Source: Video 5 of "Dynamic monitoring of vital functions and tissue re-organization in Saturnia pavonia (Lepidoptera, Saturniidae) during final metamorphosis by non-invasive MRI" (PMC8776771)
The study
The authors use 9.4 T MRI to follow intact male and female emperor moth pupae, removed from their cocoons, over the last days before eclosion.

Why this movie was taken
It compiles the time-resolved recordings, with explanatory labels. It opens with a male ("male # 4", "active ventilation", 1 s = 5 min) and ends with a female ("egg movement in pharate adult female"). A printed note says images were not recorded synchronously. No dye or genetic marker is used. In anatomical images, water- and fat-rich tissue is bright and air is dark. The paper's source recordings are coronal ventilation images (60 frames over 1 h), sagittal gated heart images (16 frames over 3 s), 3D angiography (flowing haemolymph in a glow colour map, pupal surface semi-transparent grey) and female images (240 frames over 2 h). The exact order and layout of the middle segments are unsure; playback speed probably differs between segments. No scale bar is visible in the first or last frame.

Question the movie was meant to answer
Which internal structures or fluids move inside a living pupa, where, and on what time scale?

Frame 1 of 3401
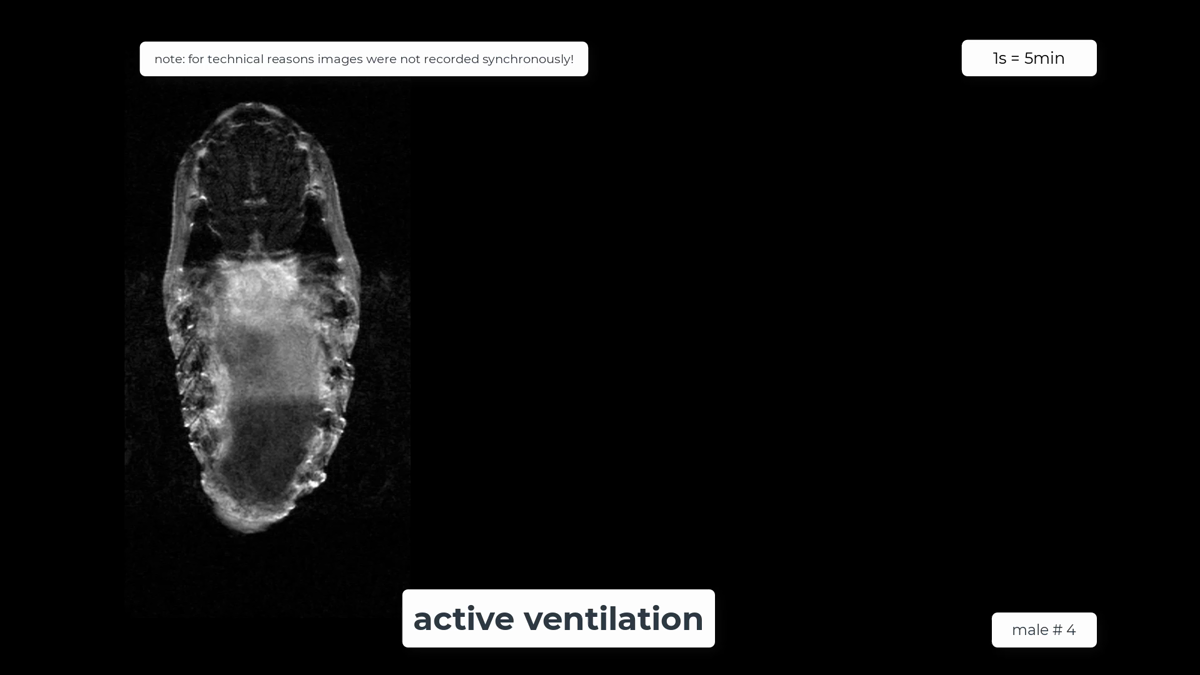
This is a living male emperor moth near eclosion, a pharate adult already largely built inside its pupal cuticle. Flight muscle probably accounts for the darker, faintly striated mass filling the thorax, with the developing wings likely forming the brighter bands along its flanks. Behind it, the abdomen holds bright, lobed tissue along both sides, probably fat body, around a broad, smoother centre that darkens toward the rear. That rear compartment is not as black as air, so it may be fluid, perhaps haemolymph or a meconium-filled hindgut; contrast alone cannot decide.

Insects deliver oxygen through air-filled tracheae opening at spiracles, while haemolymph, driven by the dorsal heart, carries nutrients and transmits pressure. In other lepidopteran pupae, abdominal contractions and haemolymph shifts compress and refill air sacs, adding bulk flow to diffusion. The black wedges at the rear of the thorax and the dark pockets along the abdominal flanks are likely parts of this air system.

The recording asks whether these spaces and the surrounding tissues move, and when. At roughly one image per minute, it can catch slow or episodic ventilation but not individual fast strokes. This frame gives only the starting anatomy: air spaces are open, but ventilation itself is not yet demonstrated.

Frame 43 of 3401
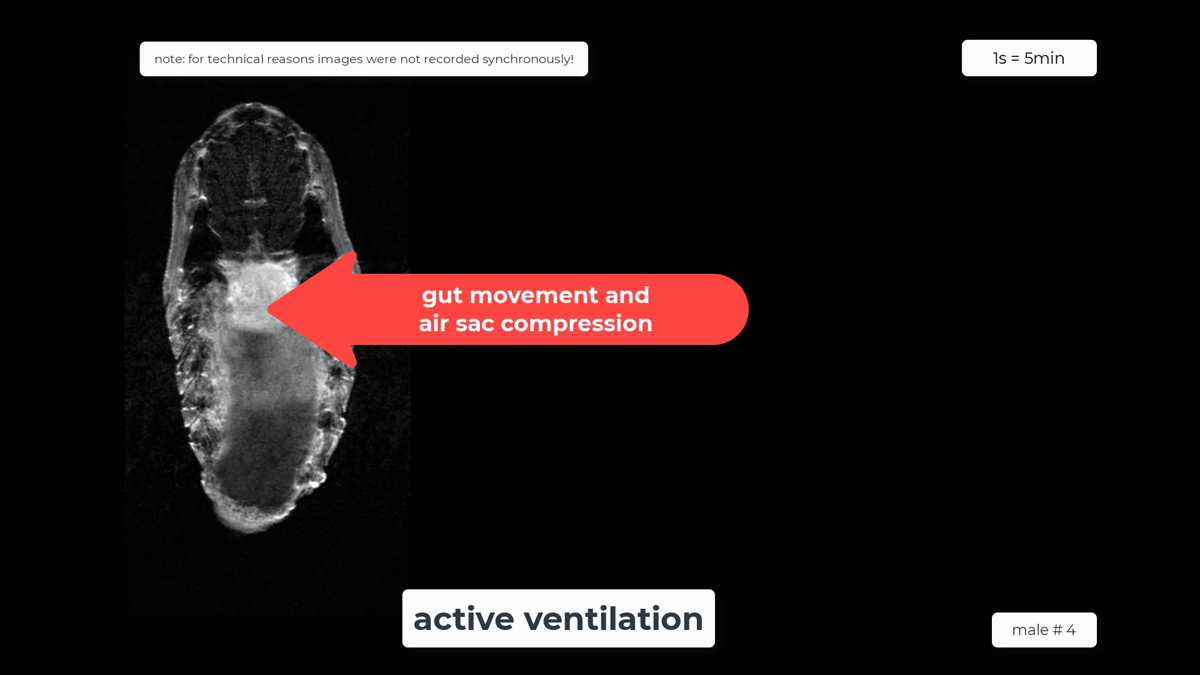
The front of the abdomen is exchanging space between soft organs and air. Early on, smeared tissue-like signal fills the region beside the bright central block behind the thorax; then dark air sacs open on both sides and the block becomes compact and sharp-edged. By the current image the visible sac is smaller again, with tissue signal back behind it; the label hides its partner. The authors' label names this gut movement and air sac compression, so the bright block is probably gut, or tissue moving with it.

The thorax, its black wedges and the body outline barely change, so the movement is internal to a stiff pupal case. Abdominal muscles probably shift haemolymph and gut against the thin-walled sacs, expelling air, with refilling as pressure falls. Neither airflow nor spiracle opening is visible.

At the printed rate the cycle from compressed to open and back spans roughly a quarter of an hour, but the early blur may include faster strokes averaged within one scan. This now supports episodic ventilation.

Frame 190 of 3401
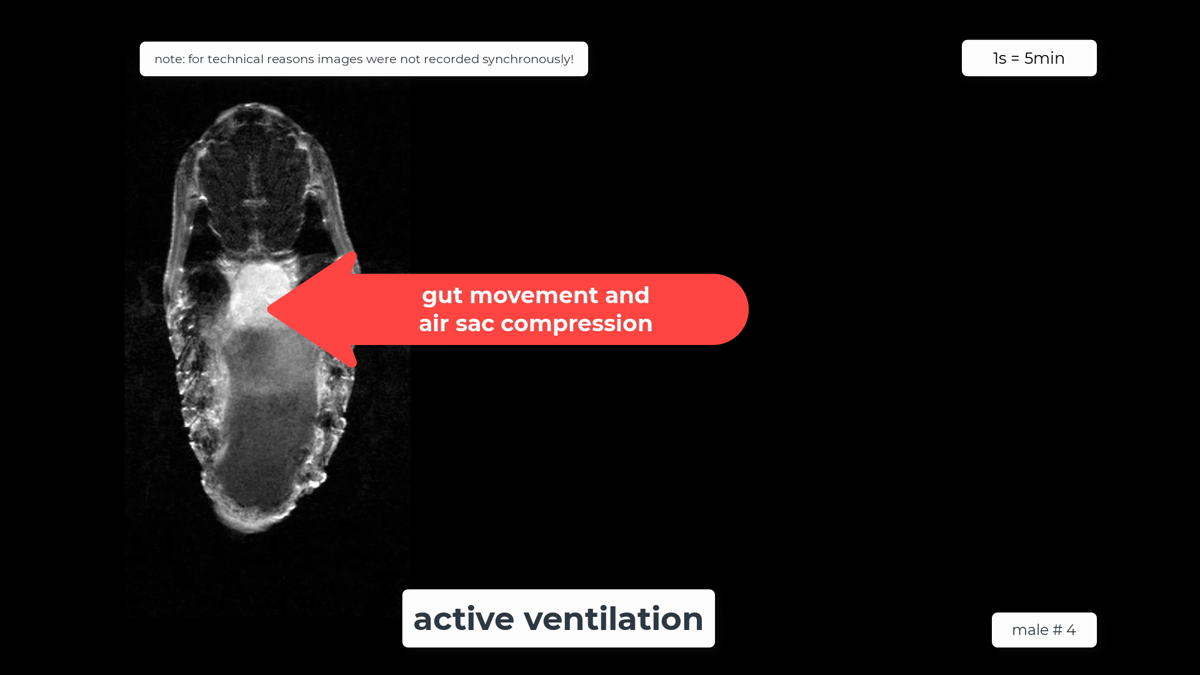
The air sac at the front of the abdomen fills and empties again and again, so the male ventilates in repeated bouts rather than staying open. Tissue signal first crowds into the sac for several minutes while the gut-associated block loses its clean outline. The sac then opens into a large dark space as the block narrows and shows a fold, and stays mostly open for about twenty minutes. Three further, briefer compressions follow before it ends open, with slightly hazy margins. At the printed rate this covers about an hour, so the bouts come roughly ten to twenty minutes apart, and shorter strokes between scans could still be missed.

The abdominal contents move too. The boundary between the paler and darker central zones tilts, is disturbed around the first reopening, then settles into a sharper, straighter line before softening again. A solid organ wall would not readily do this, so these are probably two fluids, perhaps layered gut contents, stirred by body movements. That strengthens the earlier fluid reading.

The thorax and its air wedges hardly change, so the pumping visible here is abdominal.

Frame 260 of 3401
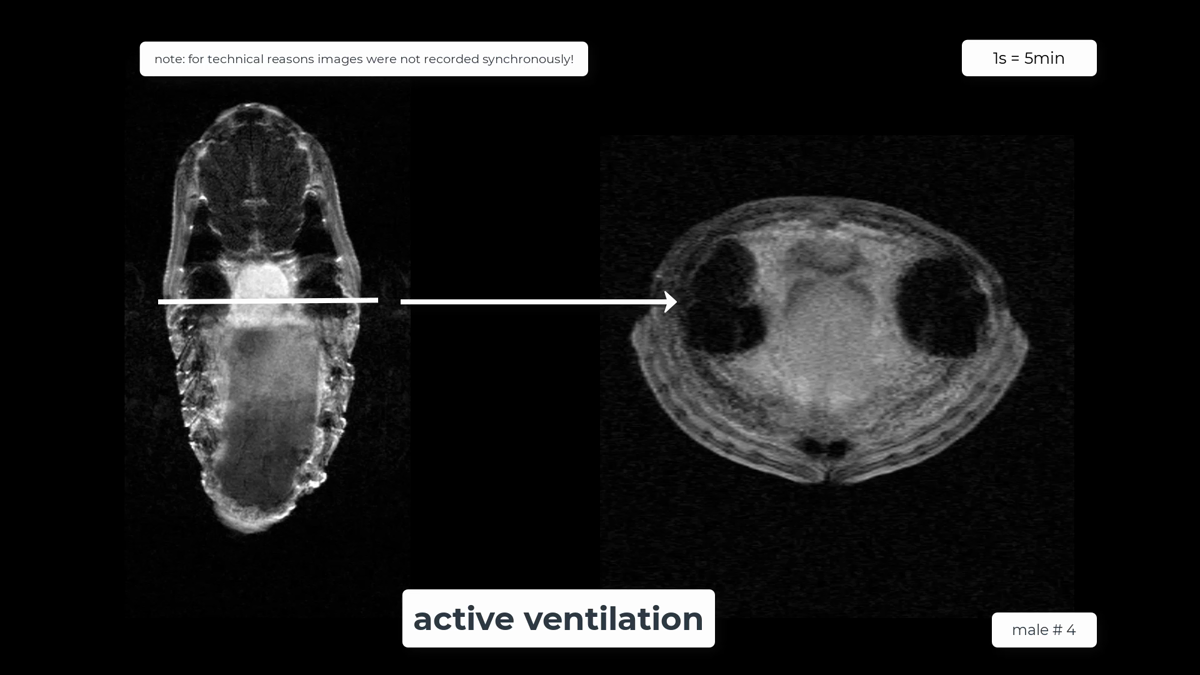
The male keeps ventilating in short bouts: the paired sacs at the front of the abdomen are open between bouts, turn hazy three times as tissue signal crowds in and the gut-associated block loses its clean outline, and reopen each time. The bouts are roughly eight to ten minutes apart at the printed rate, so he is pumping somewhat more often than before. The pale-dark boundary behind is disturbed along with the sacs, as expected if abdominal pumping stirs two fluids.

The new cross-section, cut through the sacs, shows why this works. Two large, lobed air spaces flank a rounded central organ, probably gut, so pressure on the soft contents could squeeze both sides together. The layered bands wrapping the underside to the midline are probably folded wings, supporting my earlier reading. This slice was not recorded synchronously, so its open sacs cannot be timed against the bouts.

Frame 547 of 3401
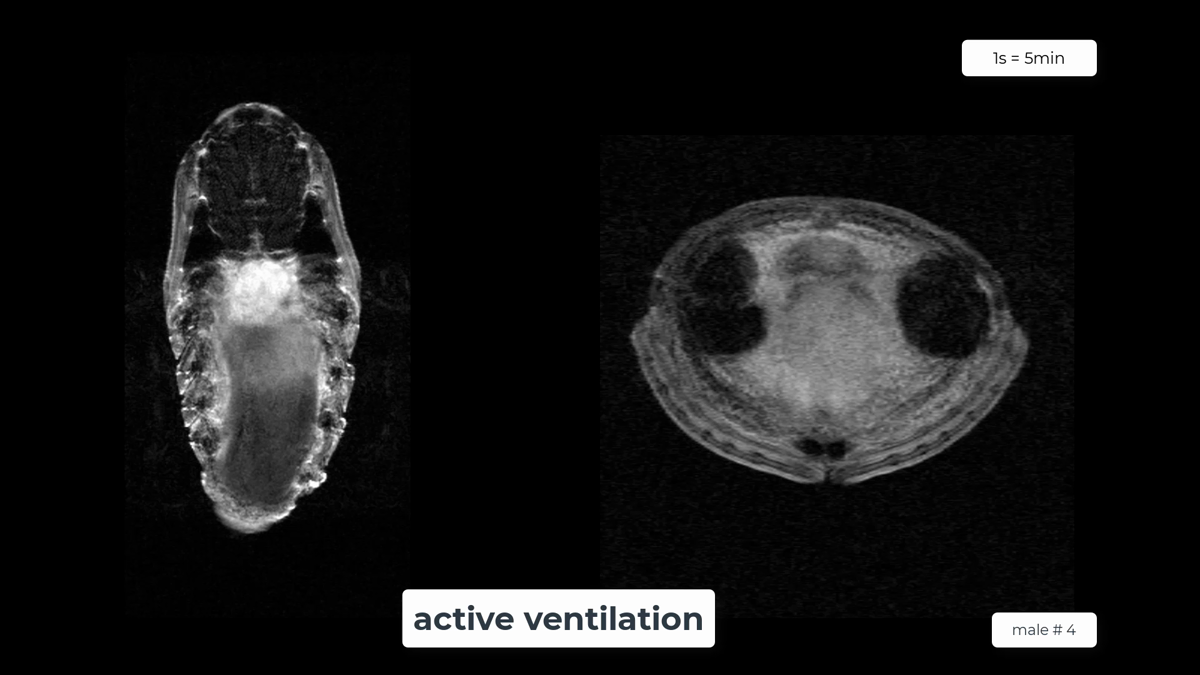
The male's paired abdominal sacs compress on both sides in the same scans, as the earlier cross-section led me to expect. Over nearly two hours at the printed rate, the cross-section records about nine compressions, typically some ten to fifteen minutes apart and lasting one or a few scans, with the sacs wide open in between and open again now. Their depth varies: in partial ones one sac keeps much of its air, while in the deepest only dark slits remain, probably residual air between folded walls, though strokes averaged within a scan could add haze.

The body outline and folded wings barely change, so the case is not squeezed inward at this level. Haemolymph and soft organs probably move in from elsewhere along the abdomen: the rounded central organ looks broader and the dorsal oval fuller in deep compression. The small paired ventral air spaces stay open, perhaps because they lie outside this pressurised cavity.

The long section now shows hazy, crowded sacs while the cross-section shows open ones, consistent with separate recordings. The long section has begun replaying its earlier scans, so its later bouts are not new; the cross-section does not repeat here, so its compressions are separate events.

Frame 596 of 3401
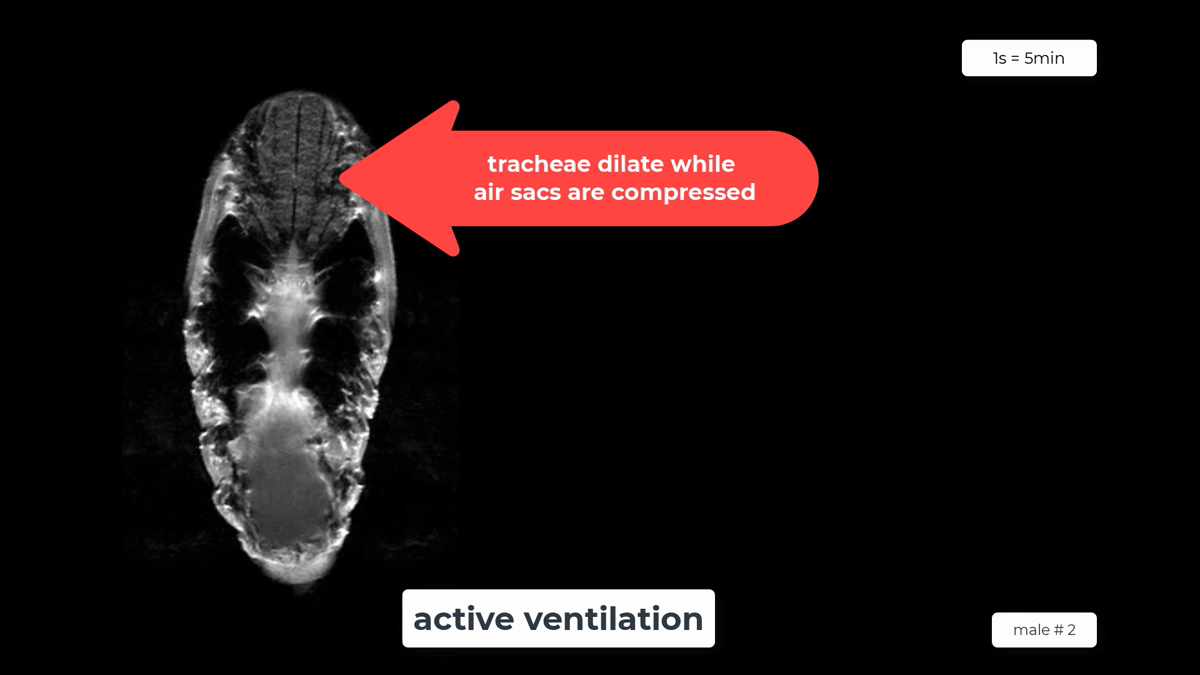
A second male shows a more extensive air system, and its two ends change together: large sacs flank a narrow central column, probably gut, along much of the abdomen, and fine dark tracheae run between the thoracic flight-muscle blocks. The main sacs stay open. Twice over these scans, about ten minutes apart at the printed rate, the front of the pale rear compartment changes from a compact cap into a broader shape that intrudes on the hindmost air space, as it does now. Each time, the midline trachea and its neighbours turn darker and broader, and between the two they are thin again. This bears out the authors' label that tracheae dilate as the sacs compress.

Abdominal pressure probably pushes air forward into the flight muscles. In adult Lepidoptera, haemolymph shifting between thorax and abdomen inflates one region's air spaces as the other's shrink. My earlier "expelling air" may therefore be partly internal transfer.

Just before the switch, male 4's sacs partly collapsed on both sides again, with tissue-like folds inside.

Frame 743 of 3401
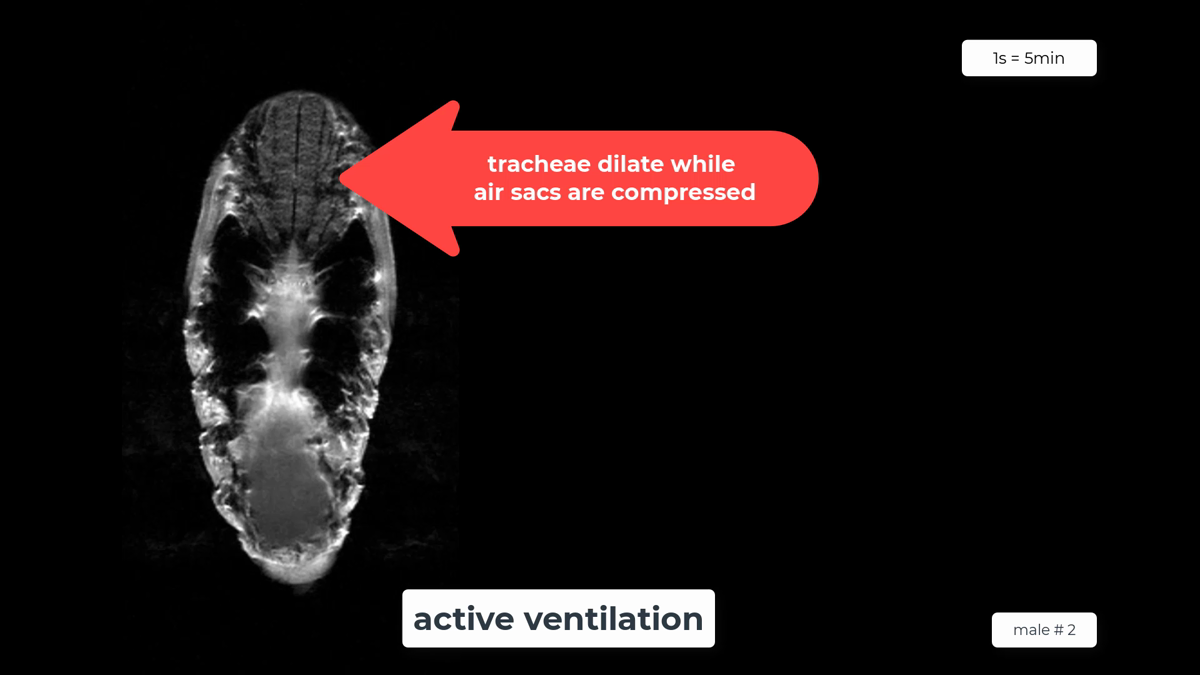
The second male repeats the coupling regularly: his thoracic tracheae widen each time his hindmost abdominal air sacs shrink. Between bouts the rear compartment keeps a compact, bright front cap, with air beside it, while the tracheal lines between the flight-muscle blocks are thin and faint. In a bout the compartment's front spreads forward and sideways, soft tissue fills the flanking air pockets, and the midline and side tracheae become darker, broader and longer. Full bouts recur about every ten to fourteen minutes and last some three or four one-minute scans, and the midline trachea darkens by roughly 30 per cent. One weaker, mostly one-sided compression leaves the midline trachea almost unchanged.

Abdominal muscles probably drive haemolymph and gut into the sacs, pushing air into the flight muscles. Haemolymph leaving the thorax could also let those tracheae expand, and a slight tissue shift through the slice could exaggerate the widening. The large forward sacs stay open, so compression here is local.

This interval spans almost exactly one hour of recording, and the compressed state now shown is the one shown at its start, replayed rather than a further bout.

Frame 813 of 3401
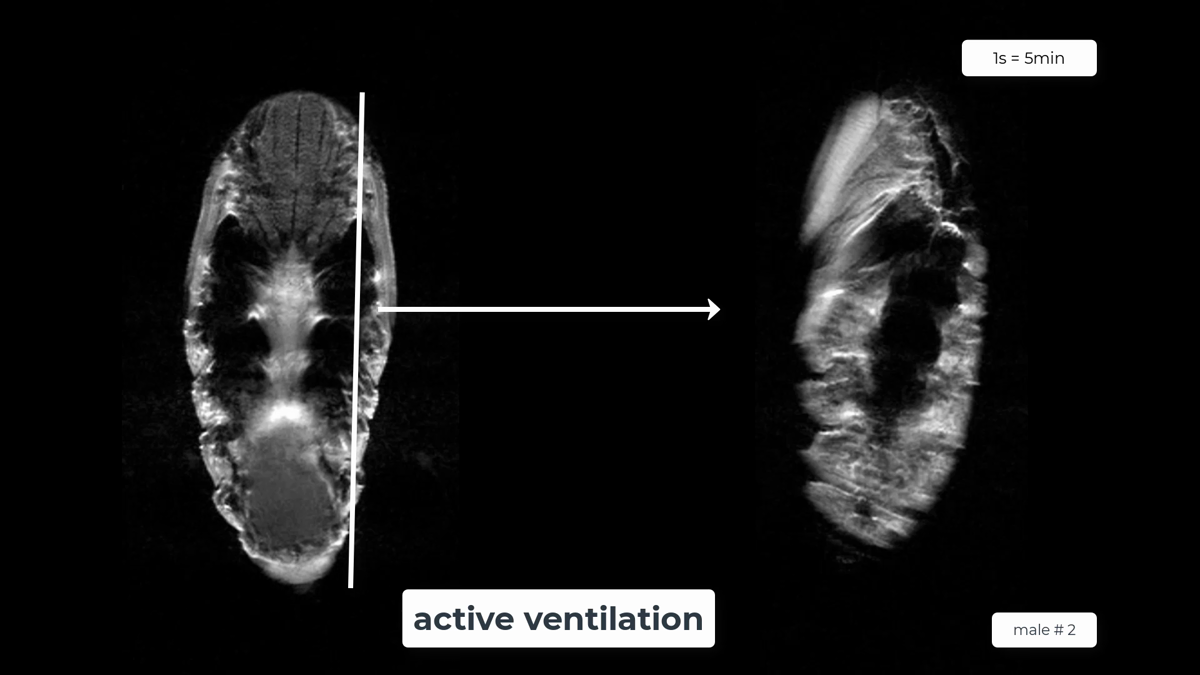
The second male compresses his hindmost sacs two more times, with the thoracic tracheae widening again. After the earlier bout releases, the rear compartment's front draws back to a compact, bright cap, air pockets reopen beside it, and the tracheae look thin. Two full compressions then follow about ten minutes apart, with only a shallow, mostly one-sided filling before them. The last is now letting go: haze still covers the hindmost sacs, but the thoracic tubes are already thin, so they seem to narrow before the sacs have fully reopened. These scans repeat the hour already shown.

The new lengthwise section, cut near one flank, shows that the air space is a long, lobed reservoir running from the thorax–abdomen junction through several segments and tapering rearward among textured tissue, probably fat body. Layered structures at the front are probably folded wing and appendages. Deep notches between abdominal segments probably mark flexible joints, where segmental muscles could shorten the abdomen and raise internal pressure. This single, separately recorded view shows no motion yet.

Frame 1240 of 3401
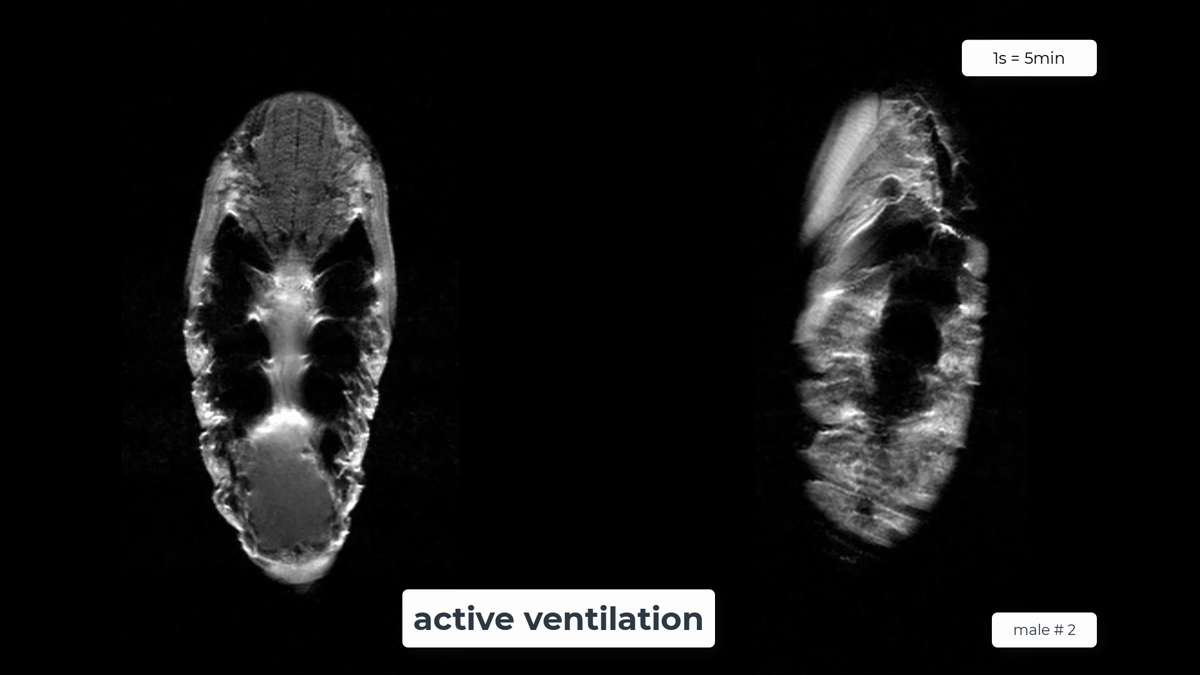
The second male settles into a regular rhythm, returning to open sacs between local compressions about twelve minutes apart, each with a thoracic response. The hazy hindmost sacs clear, then in each full compression the rear compartment's front spreads, soft tissue replaces the hindmost air, and the midline trachea between the flight-muscle blocks turns darker and broader before both reverse. The one partial filling leaves that trachea nearly unchanged, so a small displacement probably moves too little air or haemolymph to dilate the thoracic tubes visibly. With so few partial cases, a true threshold remains a guess.

The forward sacs barely change. Fine strands cross them to the body wall, probably sac walls or septa, which may help hold them open.

The flank section moves too: soft tissue repeatedly fills the tapering rear end of the reservoir while its main chambers stay open, the same rear-only compression seen from the side. A rounded, thin-rimmed profile near the thorax–abdomen junction, perhaps an expanded trachea or sac, is present in nearly every scan but briefly absent. Both sections now cycle through the same hour of scans almost three times, so repeats are not independent bouts.

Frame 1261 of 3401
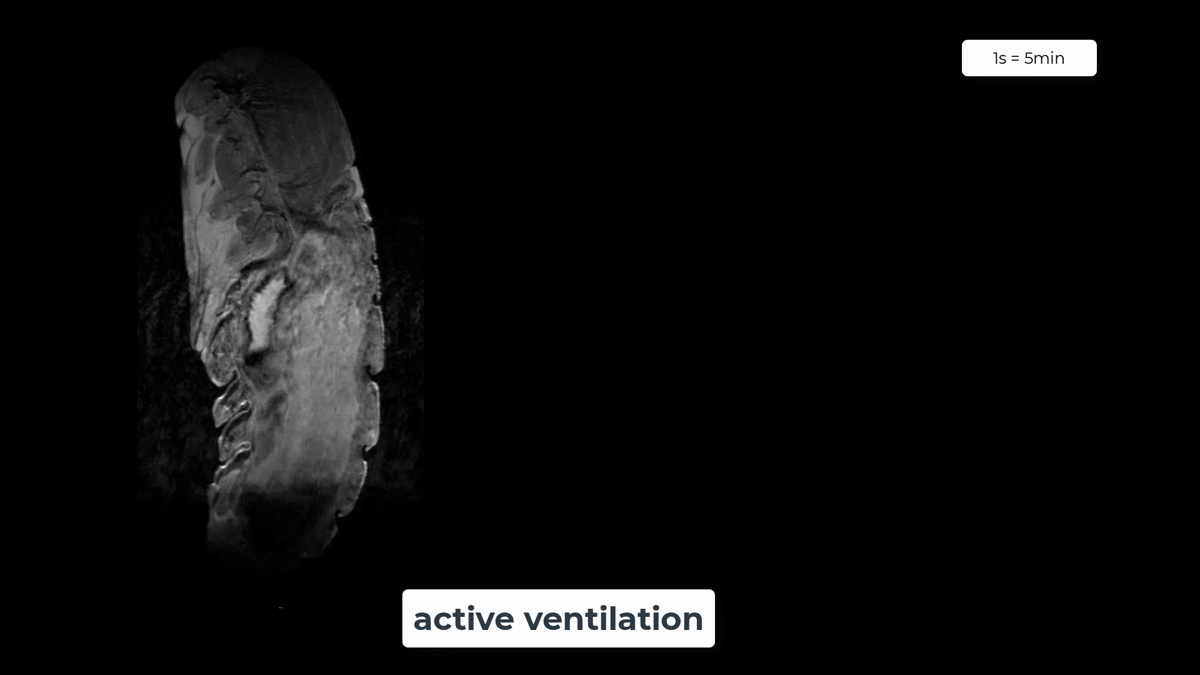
The second male is seen in one more local compression, and his thoracic tracheae respond again. Within a few one-minute scans, the rear compartment's bright cap loses its compact outline and pushes forward, soft tissue fills the air pocket beside it, and the midline trachea between the flight-muscle blocks turns darker and broader. The forward sacs stay open. This fits internal transfer of air or haemolymph toward the thorax, though the scans are a replay of a bout already shown. The flank slice was recorded separately, so it cannot be timed against this one.

The recording then switches to another, still unlabelled pupa, cut lengthwise from back to belly. Flight muscle probably forms the dark, streaked dorsal block in the thorax, with folded appendages below. Soft tissue or fluid fills most of the abdomen, with no comparably large air space in this plane. A bright, serrated-edged body with a dark rim is perhaps folded gut. The dark rear may be another fluid, or simply weaker detection there. Ventilation is not yet visible.

